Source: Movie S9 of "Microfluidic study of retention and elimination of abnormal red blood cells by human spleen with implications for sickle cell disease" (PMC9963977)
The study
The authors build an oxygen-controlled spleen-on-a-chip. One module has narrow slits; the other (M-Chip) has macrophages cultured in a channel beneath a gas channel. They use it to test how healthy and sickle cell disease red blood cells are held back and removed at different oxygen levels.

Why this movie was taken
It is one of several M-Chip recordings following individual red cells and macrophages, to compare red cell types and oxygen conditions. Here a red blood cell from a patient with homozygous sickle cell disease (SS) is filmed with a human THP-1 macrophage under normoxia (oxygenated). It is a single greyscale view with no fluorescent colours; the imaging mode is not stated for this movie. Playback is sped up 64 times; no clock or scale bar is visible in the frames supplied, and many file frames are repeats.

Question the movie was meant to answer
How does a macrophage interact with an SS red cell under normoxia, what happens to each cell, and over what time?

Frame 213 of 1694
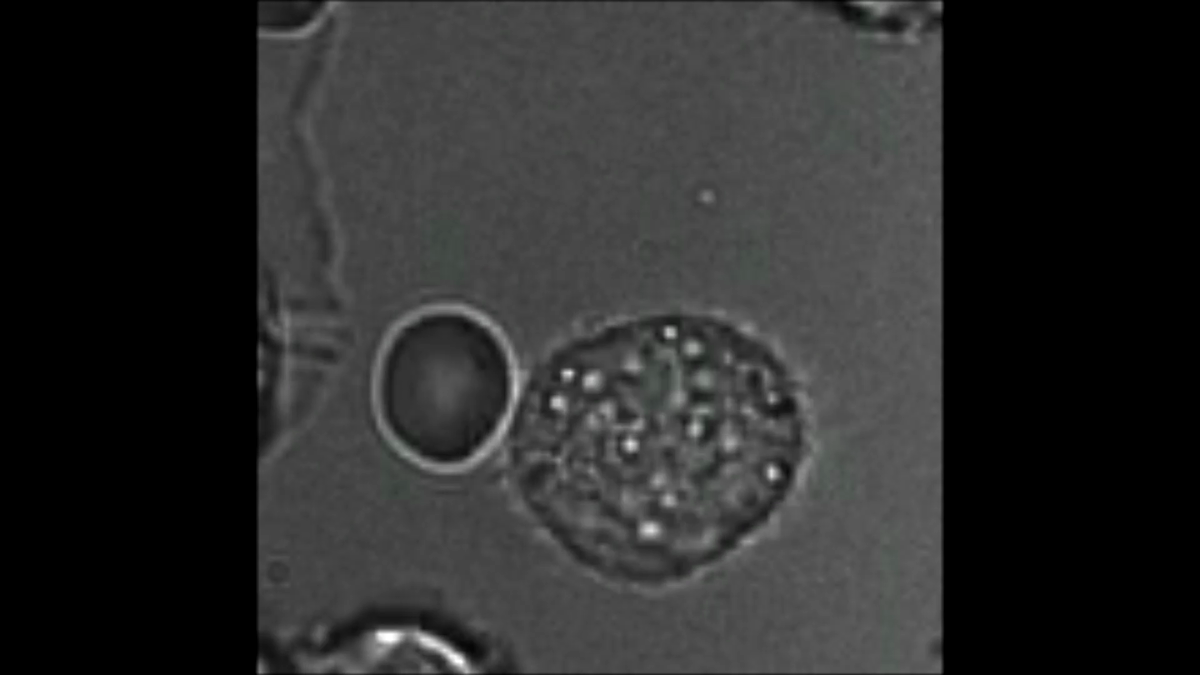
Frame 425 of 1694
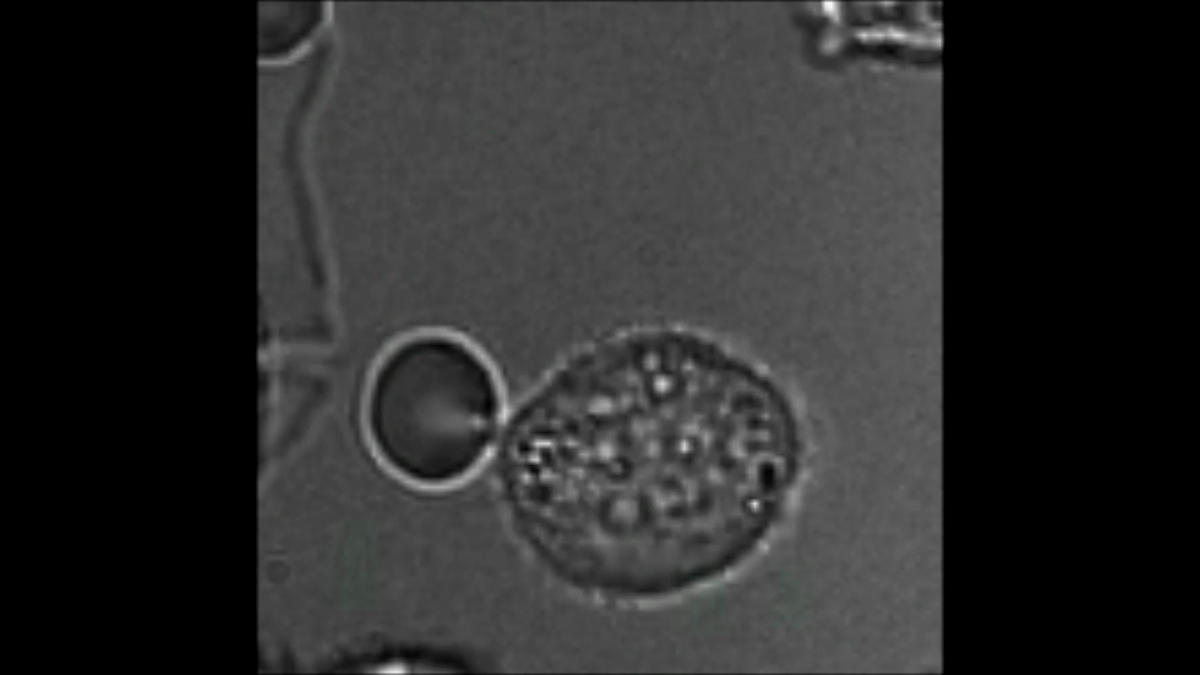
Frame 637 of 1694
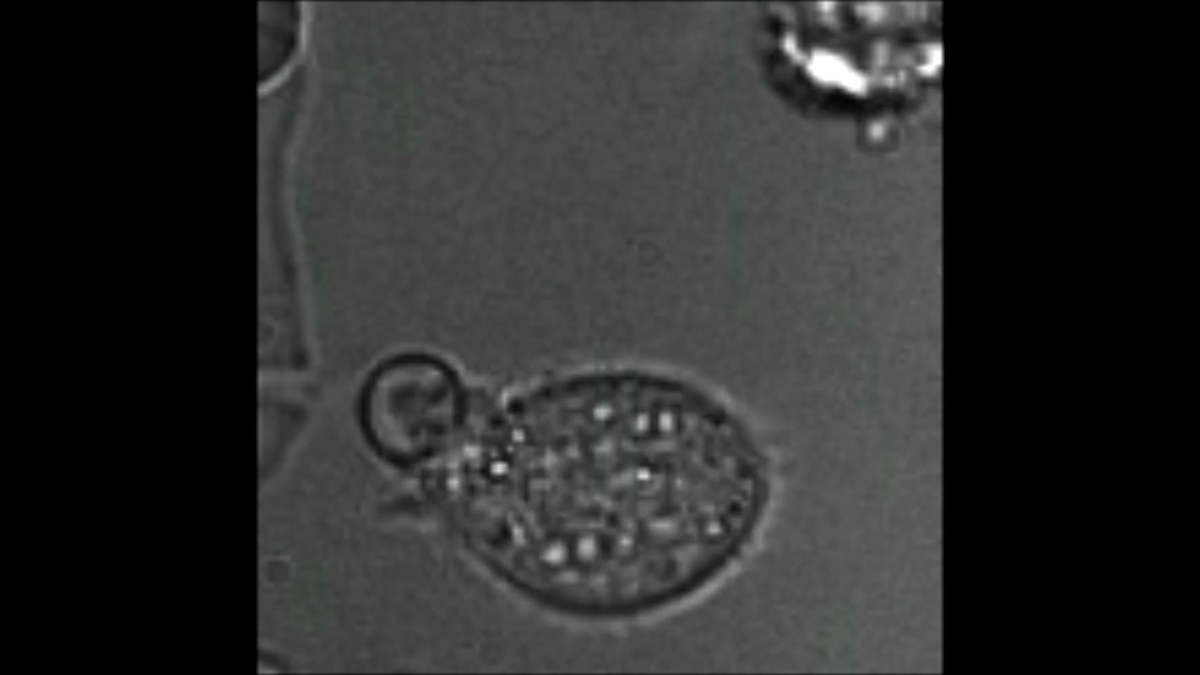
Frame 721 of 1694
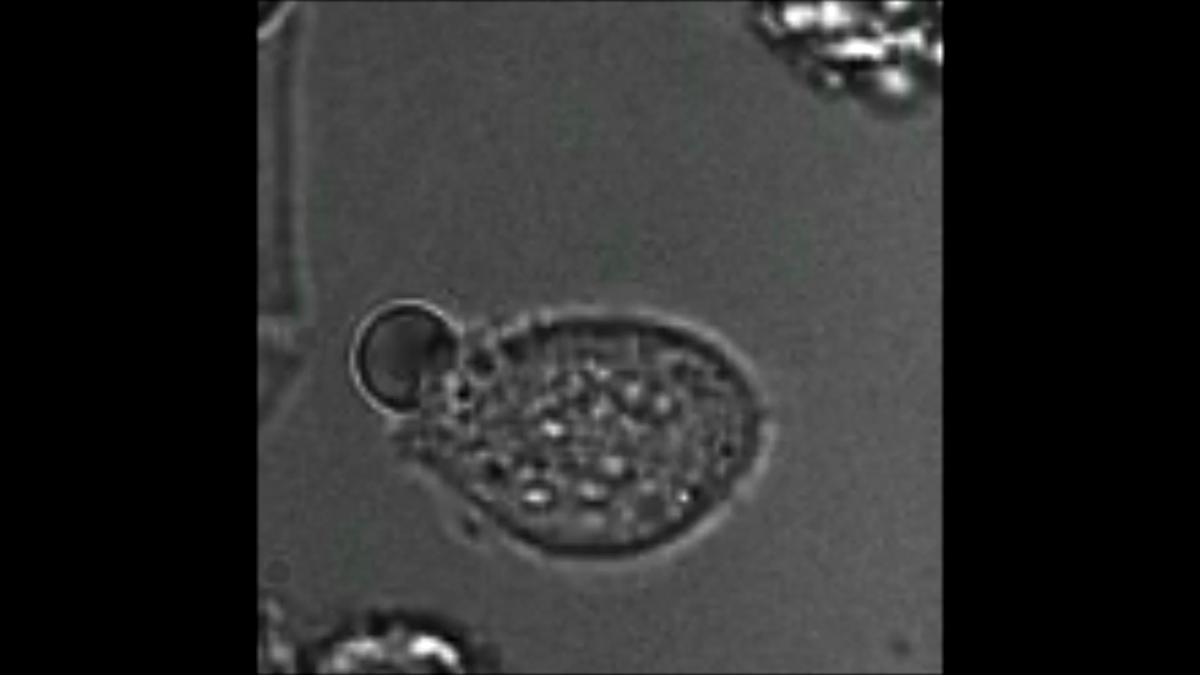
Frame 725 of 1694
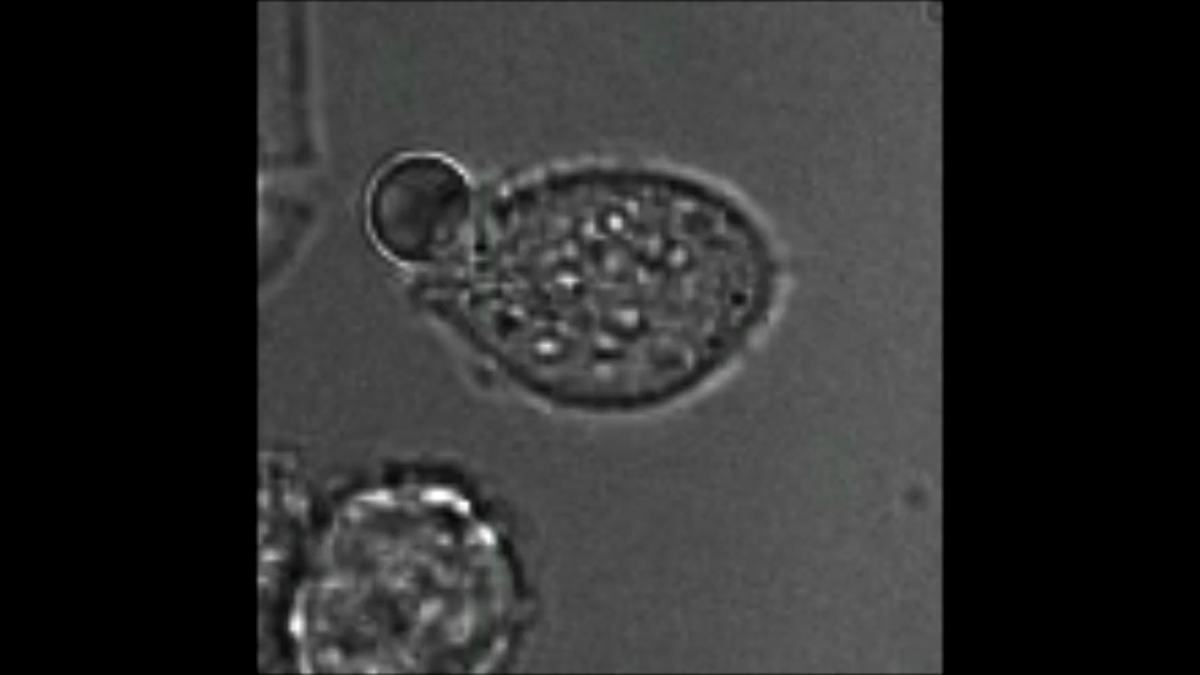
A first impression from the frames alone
Contact with the macrophage is followed by abrupt, lasting rounding of the SS red cell without engulfment. Seen: after about 400 frames of quiet contact, a cone forms at the touching point. The red cell then narrows by about a fifth between about 450 and 505 while its interior darkens under the same bright rim. It stays small and round to the end and never returns to the broad oval. Known: partial phagocytosis by macrophages is a recognised source of spherocytes, as in antibody-mediated haemolytic anaemia. Inference: the macrophage may have removed membrane, or drawn a membrane tongue into itself as a micropipette does, leaving a sphere outside. The lasting change argues against a purely elastic dent. Swelling, dehydration or cytoskeletal damage remain possible. If membrane is lost, oxygenated SS cells could be converted into slit-trappable spherocytes by macrophages that fail to eat them.

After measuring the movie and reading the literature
Macrophage contact shrinks a sickle-patient red cell to a sphere
A macrophage pinches a red cell from a sickle cell patient, and within minutes the cell becomes a smaller, lasting sphere; the paper already describes this as "pricked and burst into a spherocyte", and the movie cannot tell whether membrane, contents or both were lost.

What cannot be tested comes first: these movies carry no membrane label and no volume measurement, so neither membrane loss nor loss of contents can be proved.

The event itself is real. One red cell from a sickle cell patient sits beside a macrophage for about 400 frames at steady size (radius 74.6 +/- 0.9 px). A pinch appears at the contact point (frames 406-412) and deepens to a notch. Between about 450 and 490 the cell draws in from 70 to 56 px and its free outline becomes circular. It ends at 50-52 px, some 30% smaller, still mostly outside at the last frame. The rim keeps the same sign, so focus does not explain the size change; it does explain the pale interior at 514-700.

The step repeats in 3 of 5 other movies, one cell each: S7 and S10 (measured) and S8 (by eye). It is missing in S11, a rigid sickled cell taken in directly, and S12, a heated cell round from the start. One neighbour touching the S7 macrophage did not round, so contact alone is probably not enough, on a count of one.

The cause is inferred. In 1 of 4 rounding cells, S10, a tongue visibly joins the sphere to the macrophage. A standard disc rounding at constant volume would shrink to 0.72 of its radius. Just after rounding the ratios are 0.75 (S9), 0.67 (S10) and 0.73 (S7), and all three interiors are darker. That favours membrane being drawn away with most contents kept. Against it, late S9 falls to 0.68-0.70 and is slightly paler than the starting disc (0.88-0.94 against 0.86), and S7 at frame 403 gives 0.59, though it is then pear-shaped and half in the cup. A partial leak is therefore a serious rival. Whether membrane is cut off or only held in the contact is unknown. No cell is released, so conversion into slit-trappable spherocytes is speculation.

The source paper already reports the finding. The macrophage 'pinched the RBC membrane', formed a 'semi-conical synapse', and the cell was 'pricked and burst into a spherocyte with a significantly smaller diameter'. Fig. 4A labels both steps, and SI Fig. S2 is this very cell, unengulfed at 50 minutes. What is added is a measurement in three cells and an open question about 'burst'. The nearest other work I opened shows macrophages biting soft targets and swallowing tense ones, in other cell types. I score it as in the source paper, with low interest.

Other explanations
1. Bursting with loss of contents (the authors' word). For: late S9 interior 0.88-0.94 against 0.86 at the start; ratios below 0.72 in S10, late S9 and S7 at 403. Against: interior darker just after rounding in 3 of 3 measured cells (S9 0.86 to 0.71; S10 0.97 to 0.75; S7 0.98 to 0.48), but this contrast mixes phase and absorption. Full lysis 0.05; partial leak with resealing, alone or beside membrane uptake, 0.3. 
2. Elastic dent or cell tipped on edge. For: discs tip or fold first in S10 (251-289) and S7 (304-313). Against: in S9 the outline stays small and round for about 1,150 frames while still attached; recovery on detachment is untested. 0.1. 
3. Swelling or dehydration. For: brief darkening, slow late shrinkage. Against: change starts at the contact, one touching neighbour in S7 stays unrounded. 0.05. 
4. Contact-triggered skeletal damage or shedding without uptake. Not excludable in greyscale. 0.15. 
5. Focus artefact: excluded for size, likely for the pale period at 512-700. The rivals overlap, so values need not sum to one.

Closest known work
Nearest is the source, PMC9963977 (opened): same cell, same event, named and pictured. Left as new: only a size measurement of this step and a question over 'burst'. PMC12716991 (Cornell 2025, opened in passages): macrophages bite low-tension antibody-coated targets and engulf high-tension ones; similar logic, but the passages read use vesicles, Jurkat and HL60 cells. PMC8191298 (commentary on Walbaum, opened in passages): red cells contort and enter macrophages as spheres; rounding with entry, not outside. PMC10094208 (opened at keywords): sickle macrophage review, no match to this step. PMC1552078 (abstract only): spherocytes attributed to pitting in malaria. PMC10752522 (abstract only): modelling of macrophage retention of SS cells. Partial phagocytosis making spherocytes in antibody-mediated haemolysis is established knowledge; no primary paper found to test against. Source reference 28 (same steps in AA cells) could not be identified.

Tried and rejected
First tracker followed the wrong object after about frame 722; discarded and redone. Pale interior at 514-700 as haemoglobin loss: rejected, focus changes there. Summed darkness as haemoglobin mass: rejected in either direction, since the greyscale mixes phase and absorption. My earlier wording that contrast 'rises rather than falls' was too strong: it rises at rounding but is slightly below the start late in the movie. S1-S6 and S13-S16 not opened (limit of five).

